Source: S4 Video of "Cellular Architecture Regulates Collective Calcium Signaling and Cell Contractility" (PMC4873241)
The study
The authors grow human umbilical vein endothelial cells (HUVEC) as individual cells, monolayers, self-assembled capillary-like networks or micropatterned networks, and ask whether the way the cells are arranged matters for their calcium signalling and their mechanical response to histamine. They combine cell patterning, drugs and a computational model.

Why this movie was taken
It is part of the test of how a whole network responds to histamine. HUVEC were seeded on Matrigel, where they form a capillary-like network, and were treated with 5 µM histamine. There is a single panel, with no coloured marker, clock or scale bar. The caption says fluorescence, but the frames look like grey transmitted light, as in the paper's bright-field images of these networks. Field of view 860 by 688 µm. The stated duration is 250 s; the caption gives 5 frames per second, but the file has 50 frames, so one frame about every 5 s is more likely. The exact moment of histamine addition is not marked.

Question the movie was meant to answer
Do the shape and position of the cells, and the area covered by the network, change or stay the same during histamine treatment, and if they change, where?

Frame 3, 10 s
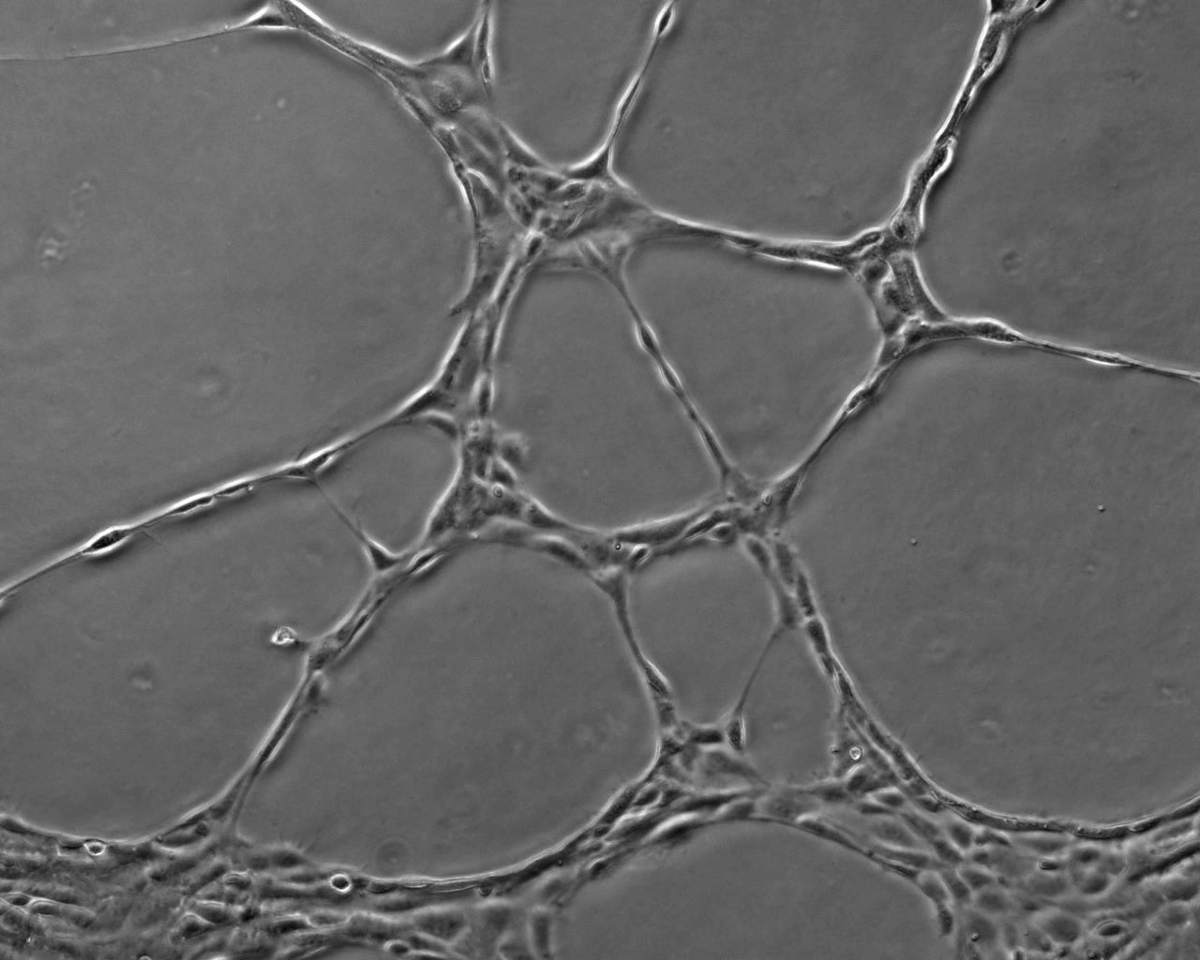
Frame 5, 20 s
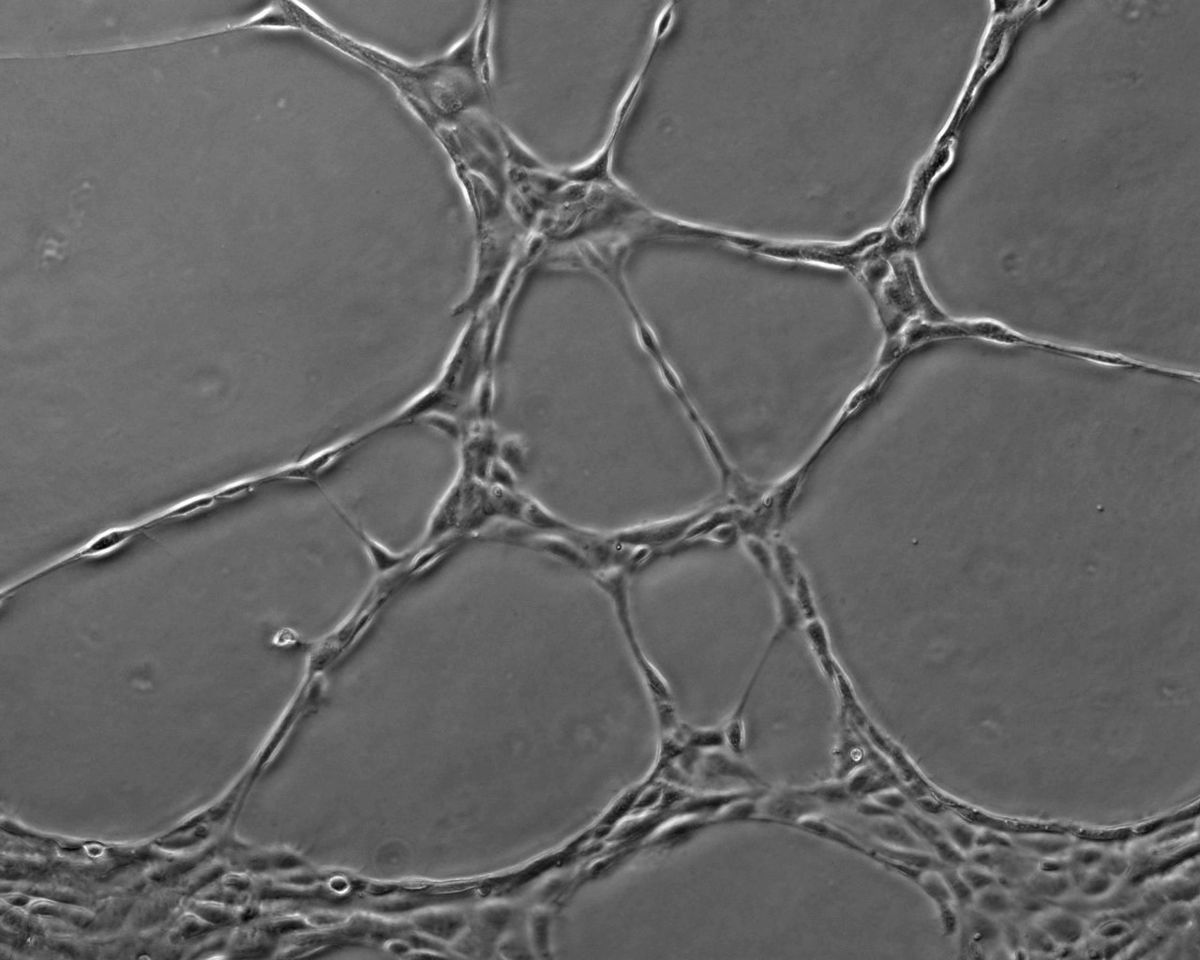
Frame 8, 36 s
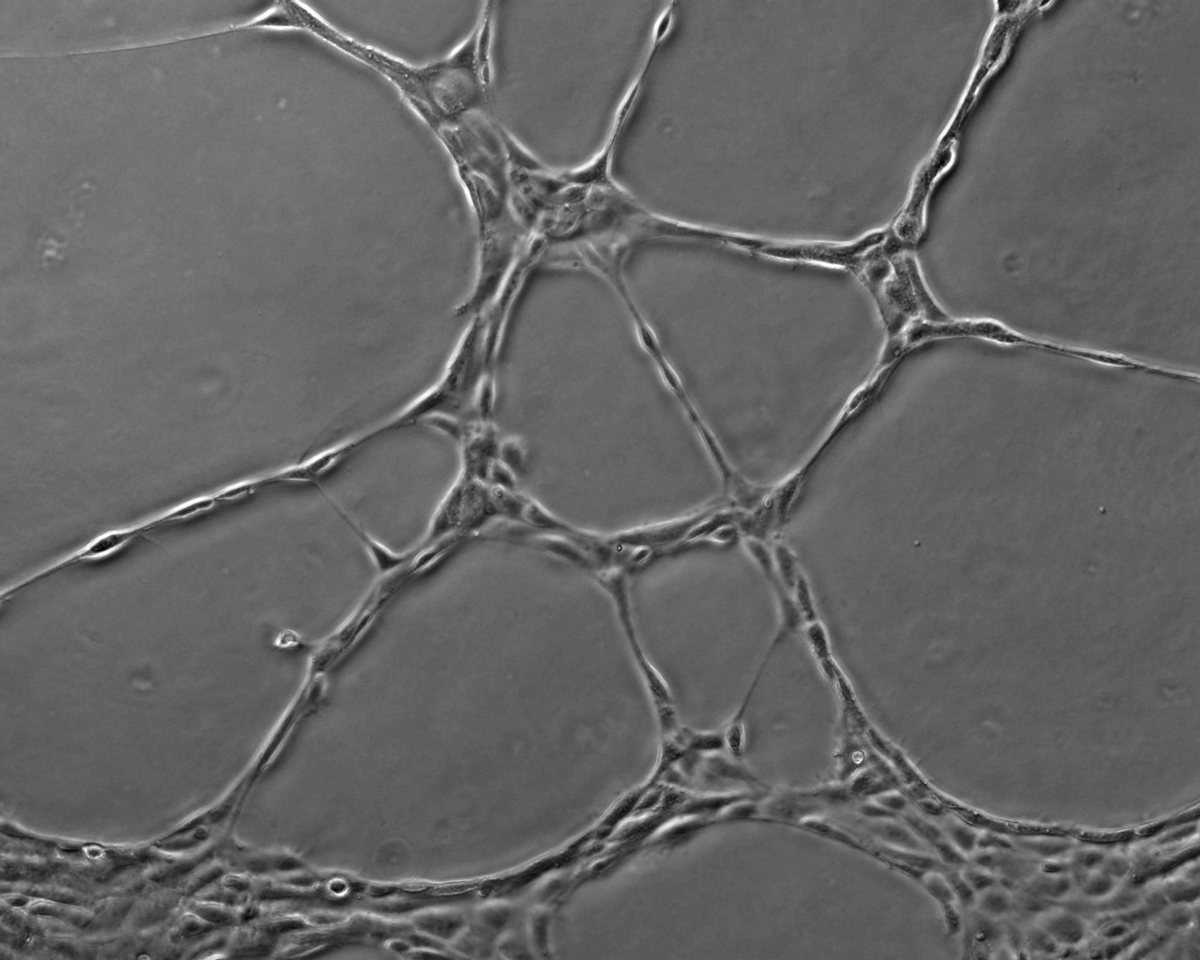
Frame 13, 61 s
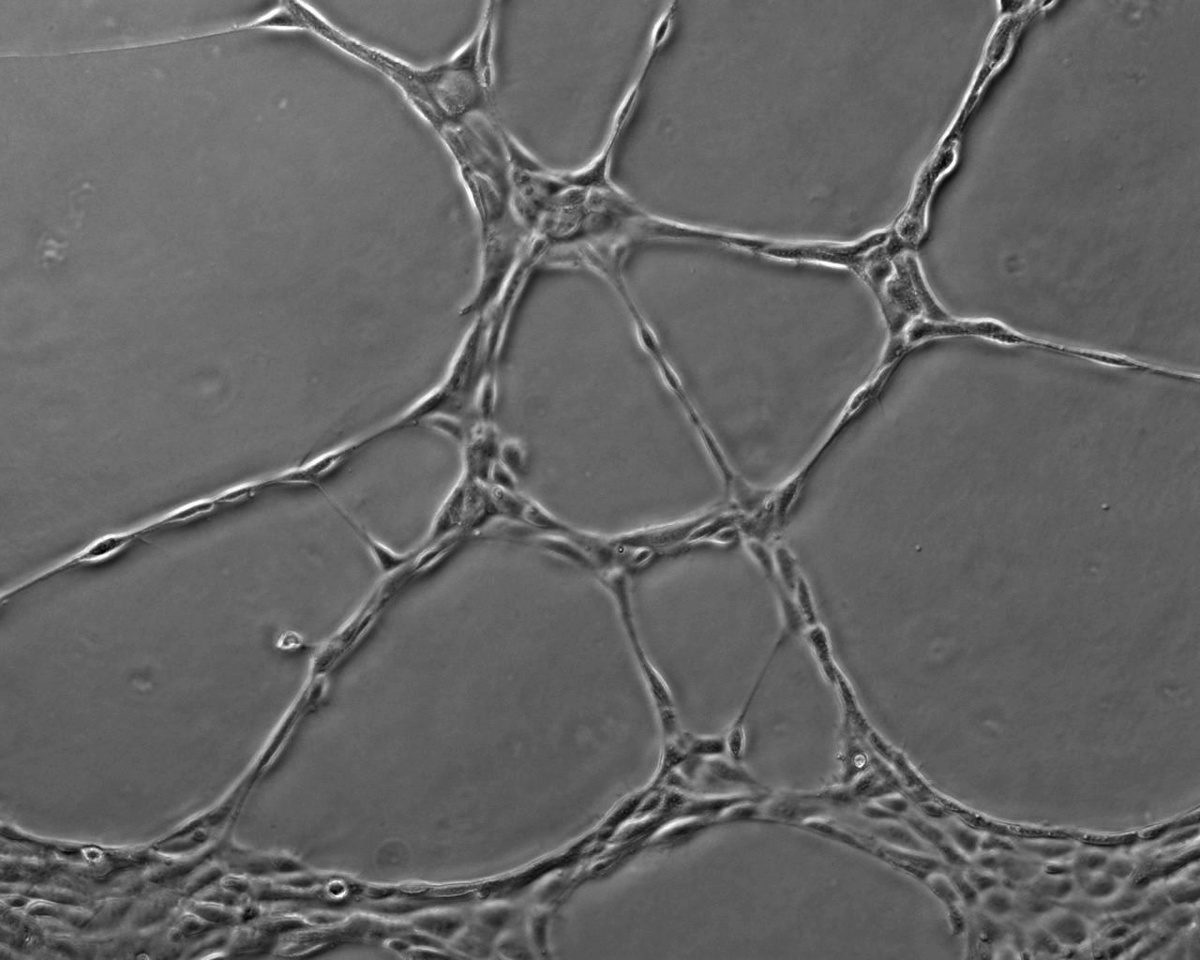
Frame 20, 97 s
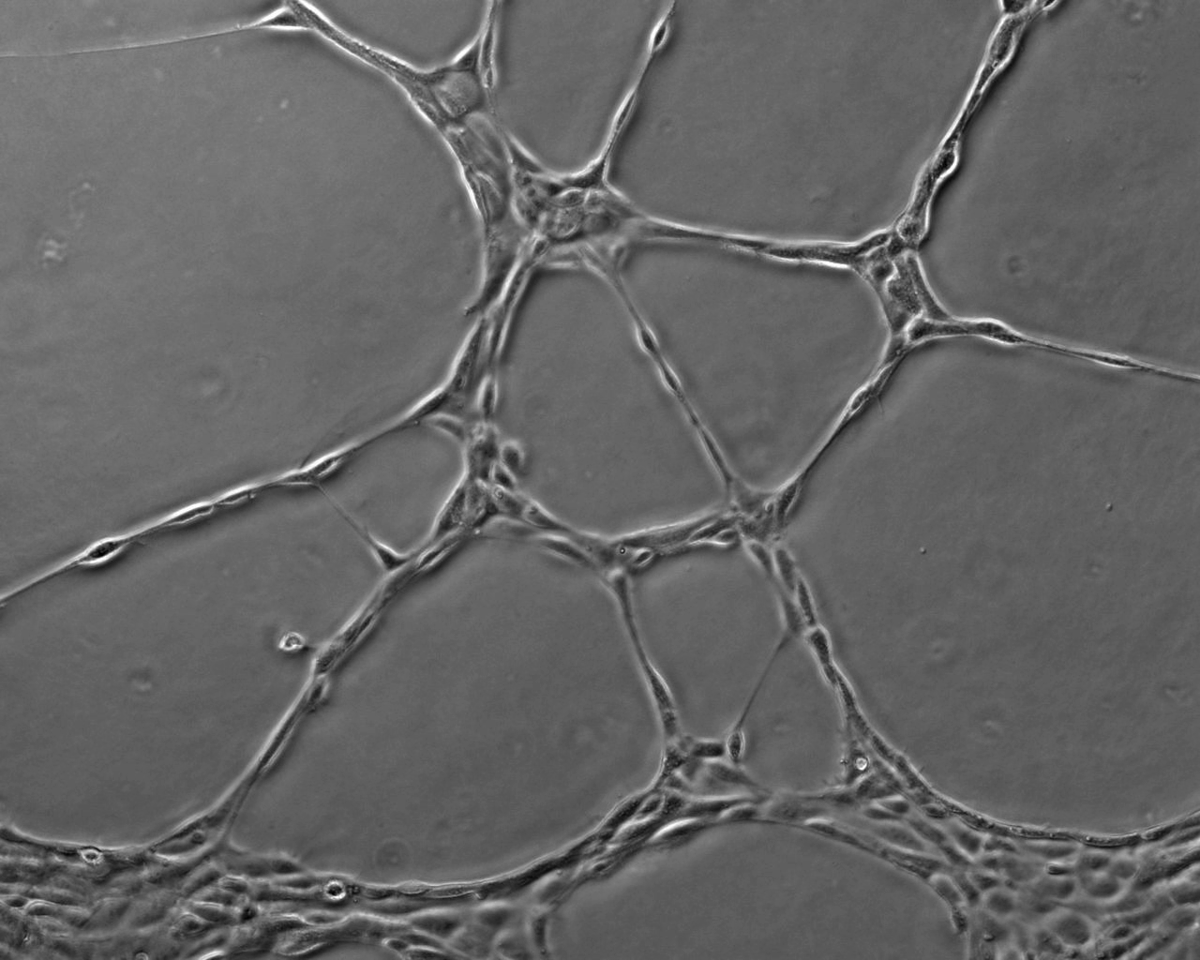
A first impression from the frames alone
Shortening depends on anchorage: the free-ended cord draws in about 10% while spans between nodes change by about 3% or less. Seen: the last spindle-shaped cell of the upper cord moves about 23 µm toward its node, and its measured stretch shortens from about 112 to 101 µm. Inter-node spans barely change length. Inference: all cells may receive similar contractile drive, but network position sets whether the drive becomes shortening or nearly isometric tension. Averaging area over the network would hide this. The cord initially runs out of view, so its far anchor is unknown, and this is one cord.

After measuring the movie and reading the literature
Histamine tightens cell clusters; cords respond unevenly
In one network of vessel-lining cells, histamine shortened one cord by about 9%, but its outer end is not shown to be free, and of 11 other cord stretches 5 lengthened by 5-8%, 5 changed by less than 3% and 1 shortened by 4%, while all 5 clusters measured tightened by 8-17%.

The tests that would settle the anchorage idea cannot be run on these files: cutting a cord end, blocking myosin, following many cords of known attachment, or measuring force or height.

The reader saw one cord, running up out of the frame, draw in by about 10% while cords between nodes kept their length. The first half holds. The last cell travels 20-22 um, and its distance from the node falls by 8-10% from 104 um. More than half of the travel is the node being drawn in, since the cord's base moves 12 um the same way. The HBSS movie shows the same field, and there the stretch changes by 0.3%.

The second half holds for 5 of 11 other stretches, which change by less than 3%. Another 5 lengthen by 5-8%, and 1 shortens by 4%. Of the 6 that run strictly between nodes, 4 lengthen and 2 shorten by about 2.5%. In all 5 nodes, median distances fall by 8-17%, with 49 of 49 pairs shortening, against at most 1.4% in the control; the pairs are not independent. Nodes are the most connected places, so 'held means not shortening' does not describe this network.

The cord is not shown to be free-ended. A faint line continues from its tip to the frame edge. Three of three other frame-leaving cords measured lengthen, with unknown attachments. The upper cord barely shortens in the first 65 s, while several others are already lengthening. I infer that compacting nodes load the cords and that this cord's tail slips; neither cause was tested. Stronger contraction of its own cells, gel movement or tilt remain possible.

Several results weaken my reading. Six of 11 stretches do not lengthen by more than 3%. Node centres N1 and N2 separate by only 3.1%. Span ends lie on node edges, so lengthening partly restates node compaction. In S6, nuclear spacing shows only a weak, uneven trend with density. S3 was only viewed. Node compaction is thus measured in one movie.

The paper reports cells moving toward nodes and about 10% area shrinkage. Fig 7 and S5 and S6 Figs show outlines and nuclear displacements, not strain by cord; Fig 6, on actin, was not opened. The nearest other paper I opened, PMC6834294, describes contractile cultures on Matrigel forming dense clusters whose narrow links break and retract over hours. What remains new is small: the split of strain between nodes and some cords within minutes of histamine, in one field.

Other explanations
1. Reader's idea: equal drive, anchorage decides shortening versus isometric tension. FOR: the upper cord is the only whole multicellular cord tracked that shortens by ~9%; 5 of 11 other stretches stay within 3%. AGAINST: 5 of 11 lengthen; nodes, the most connected sites, shorten as much; free end not shown; 3 of 3 other frame-leaving cords lengthen (attachments unknown); one cord. About 12%. 
2. Stronger contraction of this cord's own cells, whatever the anchorage. FOR: both its sub-segments shorten by 8-11%. AGAINST: late onset, though a slow contraction would also fit. About 20%; not separable here. 
3. Gel deformation carrying the cells: background spots near the network move 5-6 um, distant ones 1-2 um; spots are defocused and that tracker under-reads. Likely contributes. 
4. Height or focus change altering projected length; could affect the upper tail and the nodes. About 10% as main cause. 
5. Drift or tracking noise: opposite-direction motions and a still control; under 3% for the upper cord.

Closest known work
Nearest, opened: PMC6834294 (passages). Matrigel cultures, endothelial included, condense into dense clusters by contractility; long narrow clusters 'eventually break and retract'; gel moves with cells. Same: compaction and retracting thin links. Differs: hours-long patterning, no histamine. 
PMC4873241 (source, opened): same histamine response, cells move toward nodes, area falls ~10%; no strain by cord or node. 
PMC4749947 (search entry only, not opened): directional contraction of HUVEC on micro-posts. 
Left as new: only the measured split of strain, within about four minutes of histamine, in one field. The searches found no test of cord shortening against anchorage.

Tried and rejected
Frame-by-frame tracking gave only about 6 um for the upper cell and slid along the cord; replaced by 2-5 and 5-13 frame steps, checked on pictures and kymographs. The longer steps were not given a forward-backward test, and node pairs were tracked with one scheme only (2-5 frames). A check failed on a syntax error. Correction to my first draft: 'most' cords stretching was too wide (5 of 11), and it was the node-side half of H, not the right half, that lengthened. S6 chains could not be classed by anchorage. Sprouts in Fig 7A are too small to measure. S3 was not measured.

